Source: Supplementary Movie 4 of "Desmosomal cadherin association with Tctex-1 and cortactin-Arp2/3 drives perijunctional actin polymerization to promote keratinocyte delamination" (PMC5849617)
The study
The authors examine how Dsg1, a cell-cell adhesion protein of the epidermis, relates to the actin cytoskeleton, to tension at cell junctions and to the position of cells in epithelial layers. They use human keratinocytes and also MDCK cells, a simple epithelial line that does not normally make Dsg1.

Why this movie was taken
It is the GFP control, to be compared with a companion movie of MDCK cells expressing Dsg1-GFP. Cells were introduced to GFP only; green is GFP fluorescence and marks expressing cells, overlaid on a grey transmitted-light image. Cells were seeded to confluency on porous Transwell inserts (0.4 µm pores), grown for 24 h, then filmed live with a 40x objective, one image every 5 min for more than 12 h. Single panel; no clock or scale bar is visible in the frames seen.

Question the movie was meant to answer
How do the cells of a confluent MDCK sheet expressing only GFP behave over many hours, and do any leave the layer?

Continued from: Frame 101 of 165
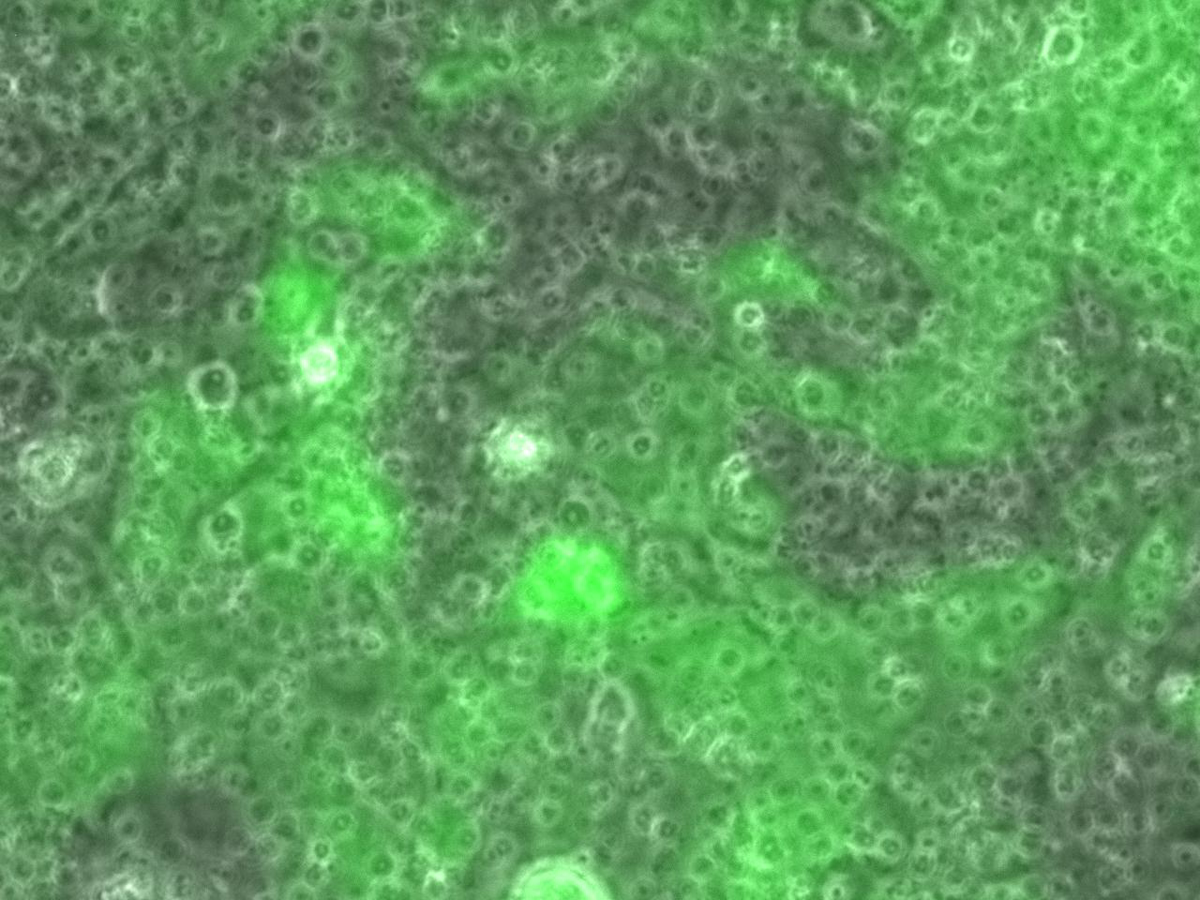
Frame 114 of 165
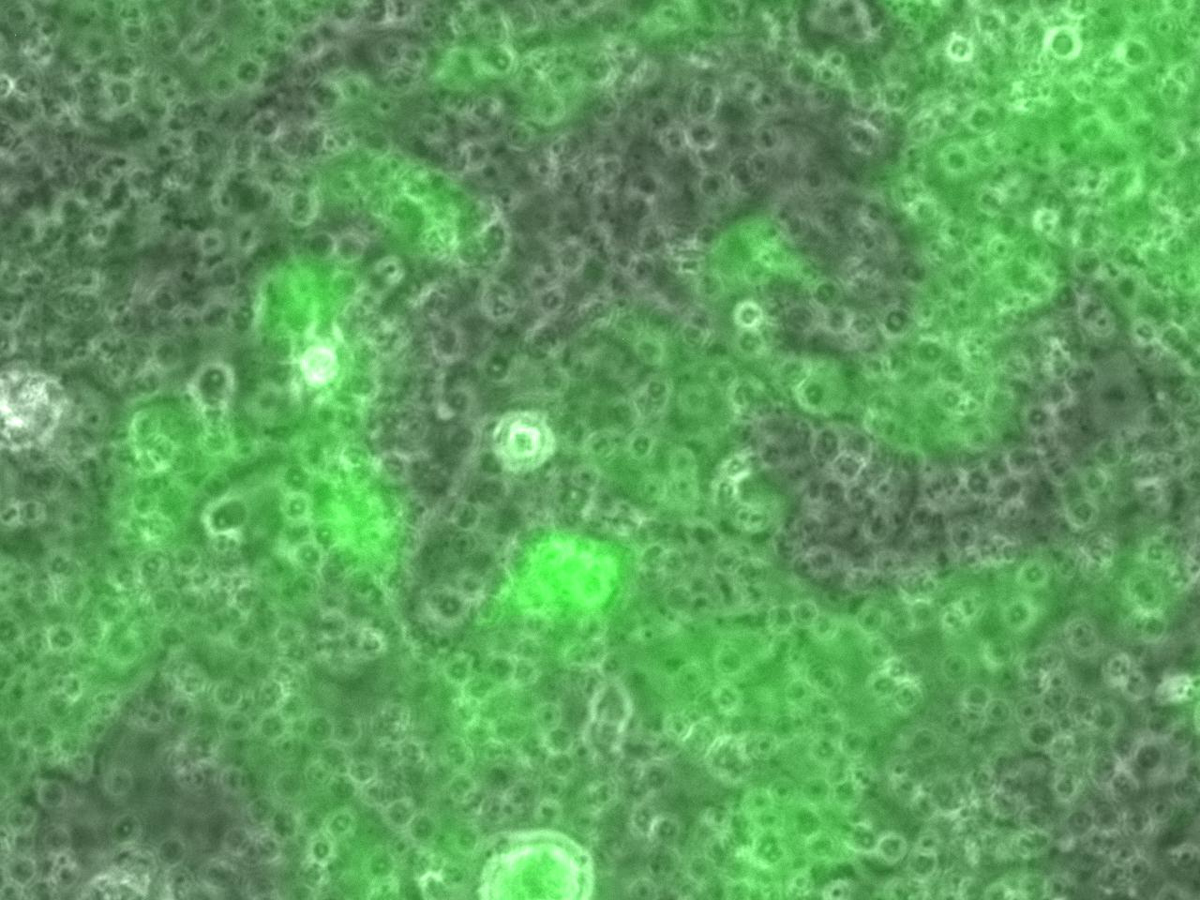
The sheet's probable dying cell stays where it condensed over these roughly 65 minutes. The refractile body above the brightest cell goes from granular to a smoother, concentric-ringed sphere, yet barely moves, while the far-left granular body slides to the sheet's edge in view and the round body at the bottom also shifts. It is therefore probably still held by neighbours or stuck to the apical surface. The rings may partly reflect focus, so completed extrusion is not shown, and no hole opens beneath it.

Living cells keep exchanging ground. At the lower left, a GFP-poor area steadily pushes up between expressers and gains a sharp, slanted border, probably one cell spreading as neighbours yield contact. The brightest cell pushes its lower left flank out again, going from dome-like to slanted, so this protrusion is repeatedly made and withdrawn. Between its left neighbours, a phase-dark, bright-rimmed space stretches into a teardrop beside a cell border, perhaps a vacuole or trapped fluid. No strong expresser leaves.

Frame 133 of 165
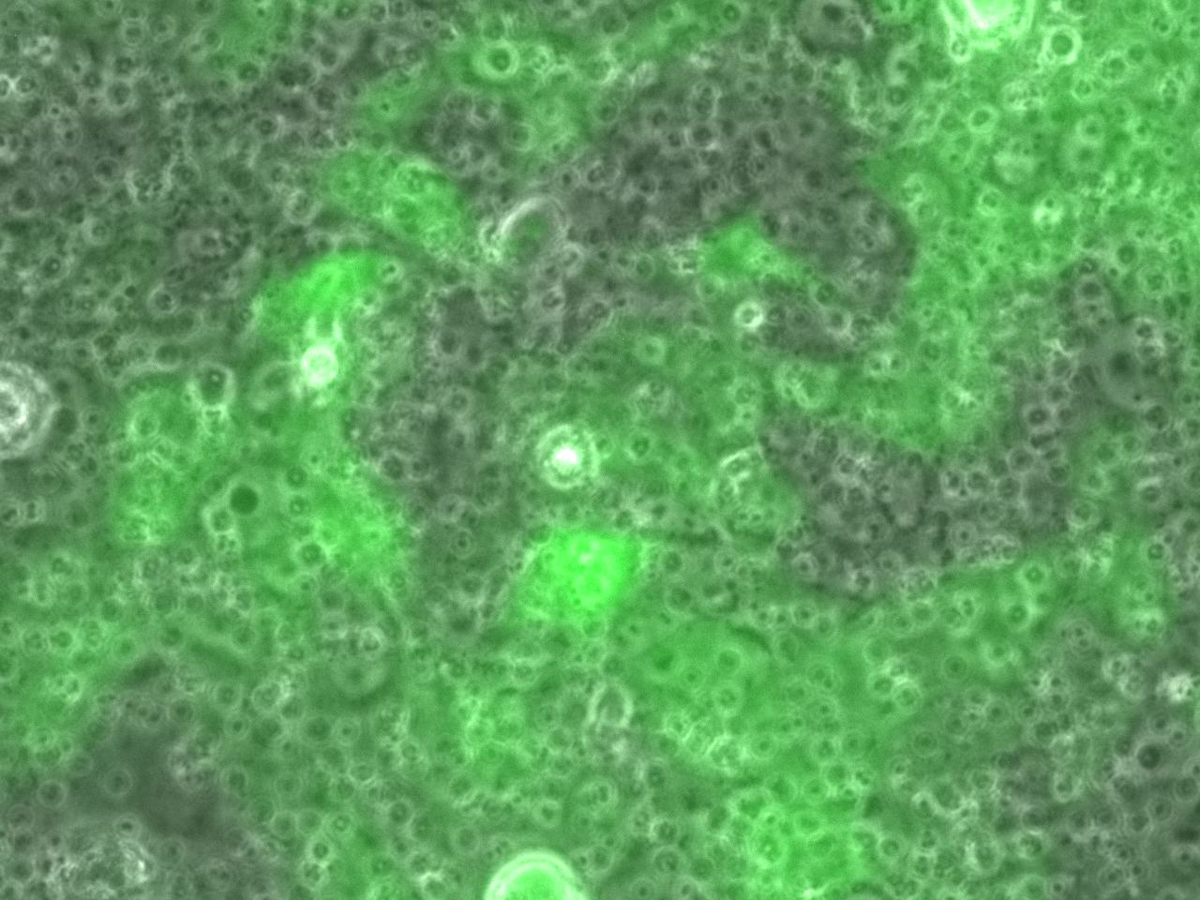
The sheet keeps remodelling over these roughly 95 minutes, and its probable dying cell now looks less firmly held. The refractile body above the brightest GFP cell slides steadily to the lower right relative to the fixed pores, while its ringed centre becomes one bright point. This weakens my earlier reading that neighbours anchor it: it more likely rests on the apical surface, shed or nearly so. No hole opens along its path.

The brightest cell first stretches into a slant, then withdraws its left flank and becomes blockier, shifted slightly right, so its earlier leftward crawl was not persistent. At the upper left, the daughter cell beside the refractile spot gradually draws its top into a slanted point. Next to the tip of its probable sister, a dark wedge edged by faint GFP gives way late to a curved, phase-bright rim around weakly GFP-positive cytoplasm, perhaps a weakly expressing cell, or part of the sister, retracting or bulging.

A round, GFP-bright body comes in from the upper right edge, where a glow had shown before it entered view. It may have floated or slid in; its origin is not seen, so it is not evidence of extrusion.

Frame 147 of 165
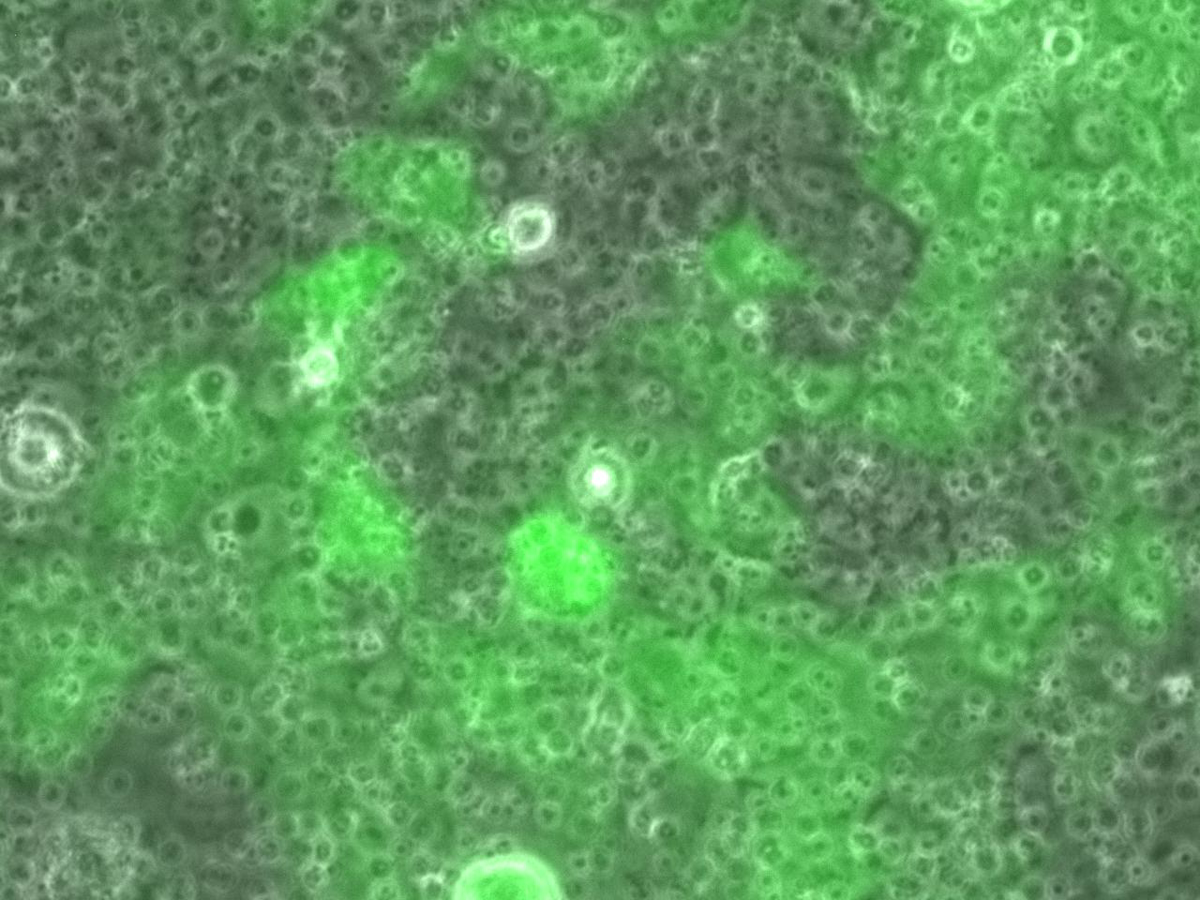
A second probable dying cell condenses within this GFP-only sheet. Beside the tip of the outer daughter, the curved phase-bright rim closes into a ring within about 10 minutes, shrinks into a compact refractile body over the next 15, then stays there for the remaining 45 or so. GFP inside it is about twice that of the GFP-poor cytoplasm beside it and declines as the body condenses, so my "retracting or bulging" reading now leans toward collapse of a weakly expressing cell, or a large bleb from the expresser it touches. Mitotic rounding looks less likely, since the body is far smaller than neighbouring cells and does not split, unlike the cell that divided lower down. No gap opens, so neighbours may have sealed beneath it, but expulsion is not shown.

The brightest GFP cell draws in its corners, becoming rounder and sharper as it shifts left, while losing less than a tenth of its area. Evened-out cortical tension explains this more simply than early division or extrusion, and it has no refractile halo. The older dying body slides the opposite way, supporting its loose attachment. The upper-right round body mostly leaves view, consistent with floating.

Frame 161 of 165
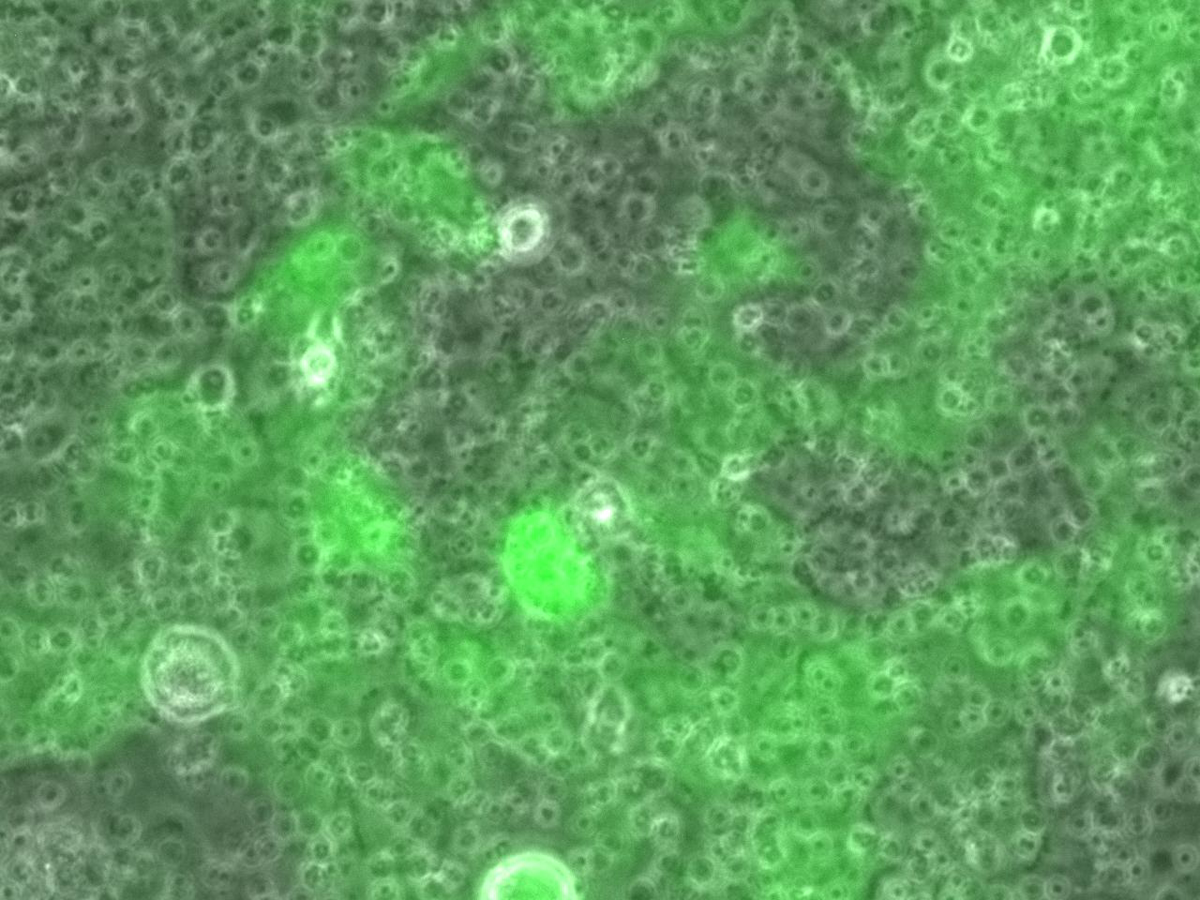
The sheet carries what is probably a shed cell across its surface while staying closed. The large ringed body at the far left glides down and inward over these roughly 70 minutes, pausing and restarting, and the GFP-expressing cells it passes neither deform nor part. That fits a detached body lying on the apical side and moved by fluid, though where it left the layer was not seen. The second dying body stays put beside the outer daughter at the upper left, whose tip carries a small GFP-filled knot against it, perhaps a tether or cytoplasm spreading into space it vacated.

The brightest GFP cell elongates into a narrower, slanted oval, but its area stays about the same. It is therefore being reshaped rather than shrinking, which argues against early extrusion, and with no halo or rounding it is not visibly entering division. The older dying body slides against its flank and dims.

The dark teardrop between its left neighbours fades late while focus holds steady, as if a vacuole emptied or trapped fluid drained. The lower-left GFP-poor area loses its upward peak, another reversible exchange of ground.

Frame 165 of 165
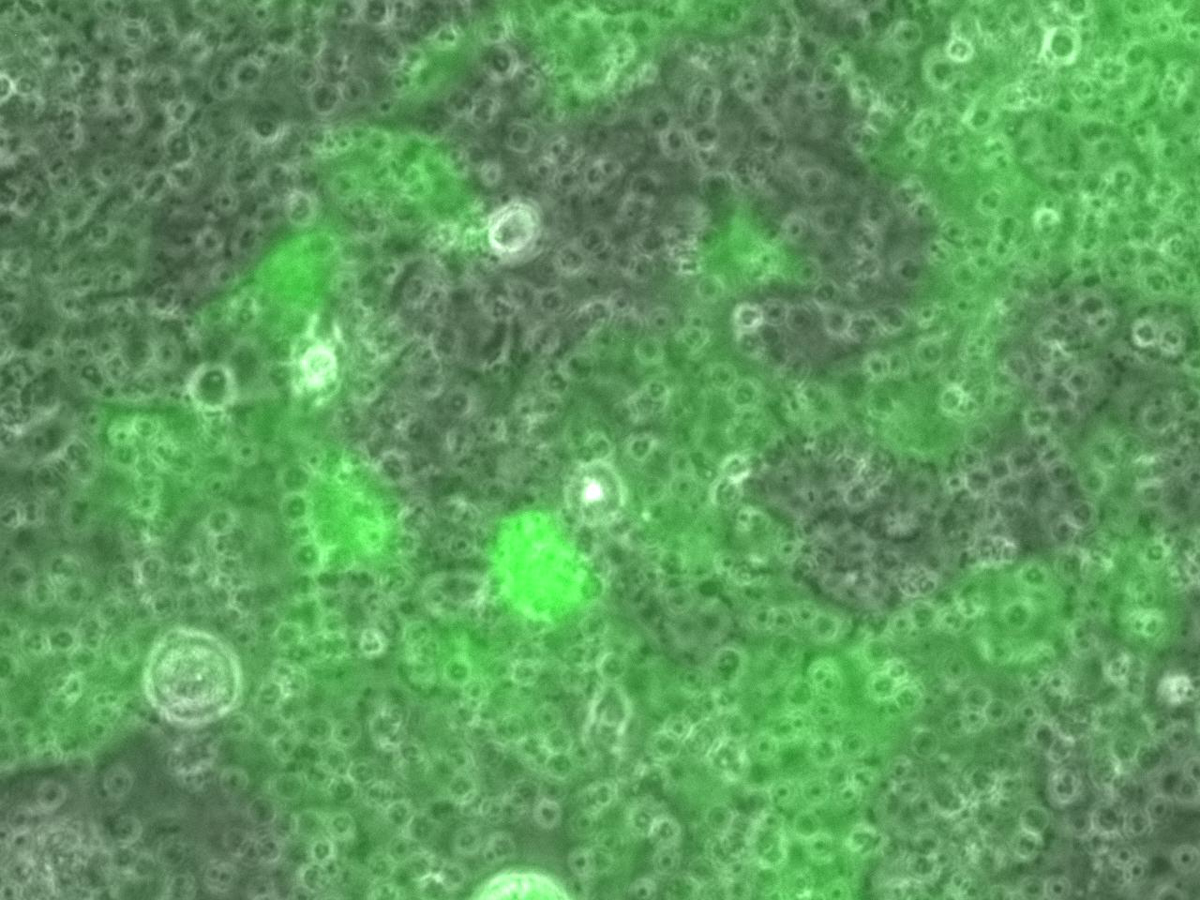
The sheet ends as it began, closed and slowly trading shape, with no strong expresser visibly leaving. In these last 20 minutes the brightest GFP cell relaxes from a narrow, slanted oval into a slightly wider, blunter shape with ragged edges and shifts a little left. This further weakens the case for early extrusion or mitotic rounding, although the movie stops before its fate is settled.

The expresser above the refractile spot at the upper left gradually draws in its upper right end and extends a straight-edged point to the lower left, probably spreading on one side as junctions shorten on the other. The older dying body slides back up, away from the brightest cell's flank, again fitting loose attachment, while the second barely moves.

Over the whole movie, GFP-only cells mostly make reversible shape changes within a cohesive layer. Two expressing cells divided, and two bodies condensed in place in cells with weak or moderate GFP, so low background turnover runs in both directions, though pores could hide other losses. Only the companion movie can show whether Dsg1 raises the rate of loss.

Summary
MDCK cells stay joined as a closed layer because cell-cell junctions hold neighbours together, and they change shape as actomyosin tension shifts against those junctions and the insert. In this GFP-only sheet, cells jostled for about 13 h 40 min without opening a visible gap. The brightest GFP cell went from angular to compact by about 3 h 35 min, domed and flanked by 7 h 35 min, blocky at 11 h, narrow and oval near 13 h 20 min, then wider again, drifting about half a cell width left overall. After losing roughly 15% of its area in the second hour it changed shape with little change in area. Its left neighbour contracted, respread to about twice the area by 5 h, and contracted again.

Two expressing cells divided in the plane of the layer: the upper-left crescent, most likely, at about 6 h 10 min, and more clearly a rounded cell lower down at about 8 h 10 min. Two cells with weak or moderate GFP probably died: one condensed above the brightest cell between about 7 h 40 min and 8 h 20 min, the other beside a daughter of the crescent between about 10 h 50 min and 11 h 25 min. The first body later slid about, while the second stayed put. A large, apparently detached body glided across the lower left by the end.

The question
The movie answers the question partly. Cells expressing only GFP remain in a cohesive sheet with slow, mostly reversible shape changes and occasional division: the brightest cell is still broad and in contact with neighbours in frames 1, 44, 92, 133 and 165, and no strong expresser is seen leaving. Weak or moderate expressers may leave occasionally: compact refractile bodies form around frames 92–101 and 131–138, but expulsion itself is not visible. Round bodies at the margins, some containing GFP (frames 75, 126, 165), may be shed cells, but their origin is unseen. The companion Dsg1-GFP movie, with the same number of frames, shows what frequent loss looks like: it starts with few rounded bodies and ends with dozens, many GFP-positive, against only a handful here. Loss is thus a background event in the control field, though one field of each, pores and the lack of a side view prevent a firm rate.

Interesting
The brightest cell's left neighbour contracts and respreads over hours, and between about 1 h and 7 h 30 min its area and peak GFP change in opposite directions. This could mean that cell height rises and falls with junctional tension. I am fairly sure of the reversals, less so of the cause, because its GFP also rose for a time while its area grew. The brightest cell is clipped by the display, so it cannot test the idea. Confocal z-stacks with a myosin reporter, with and without blebbistatin, would.

The lower-left round body lost its GFP between about 5 h 45 min and 6 h 15 min while its granular outline stayed, whereas a second round body at the bottom edge, in view from about 6 h 10 min to the end, kept its GFP. The first may be a shed cell whose membrane failed, the second one still intact or newly shed. Confidence is low to moderate, because a bright body could instead have slid from one place to the other. Propidium iodide, a caspase-3 reporter and side views would separate these.

A dark, bright-rimmed space between the brightest cell's left neighbours enlarged from about 8 h 20 min, persisted as a round dark spot to nearly 13 h, and faded by the end with focus steady. It could be a vacuole or fluid trapped between cells that then drained. Confidence is low. Membrane dye, apical markers and fluid-phase dextran would show which compartment it belongs to.

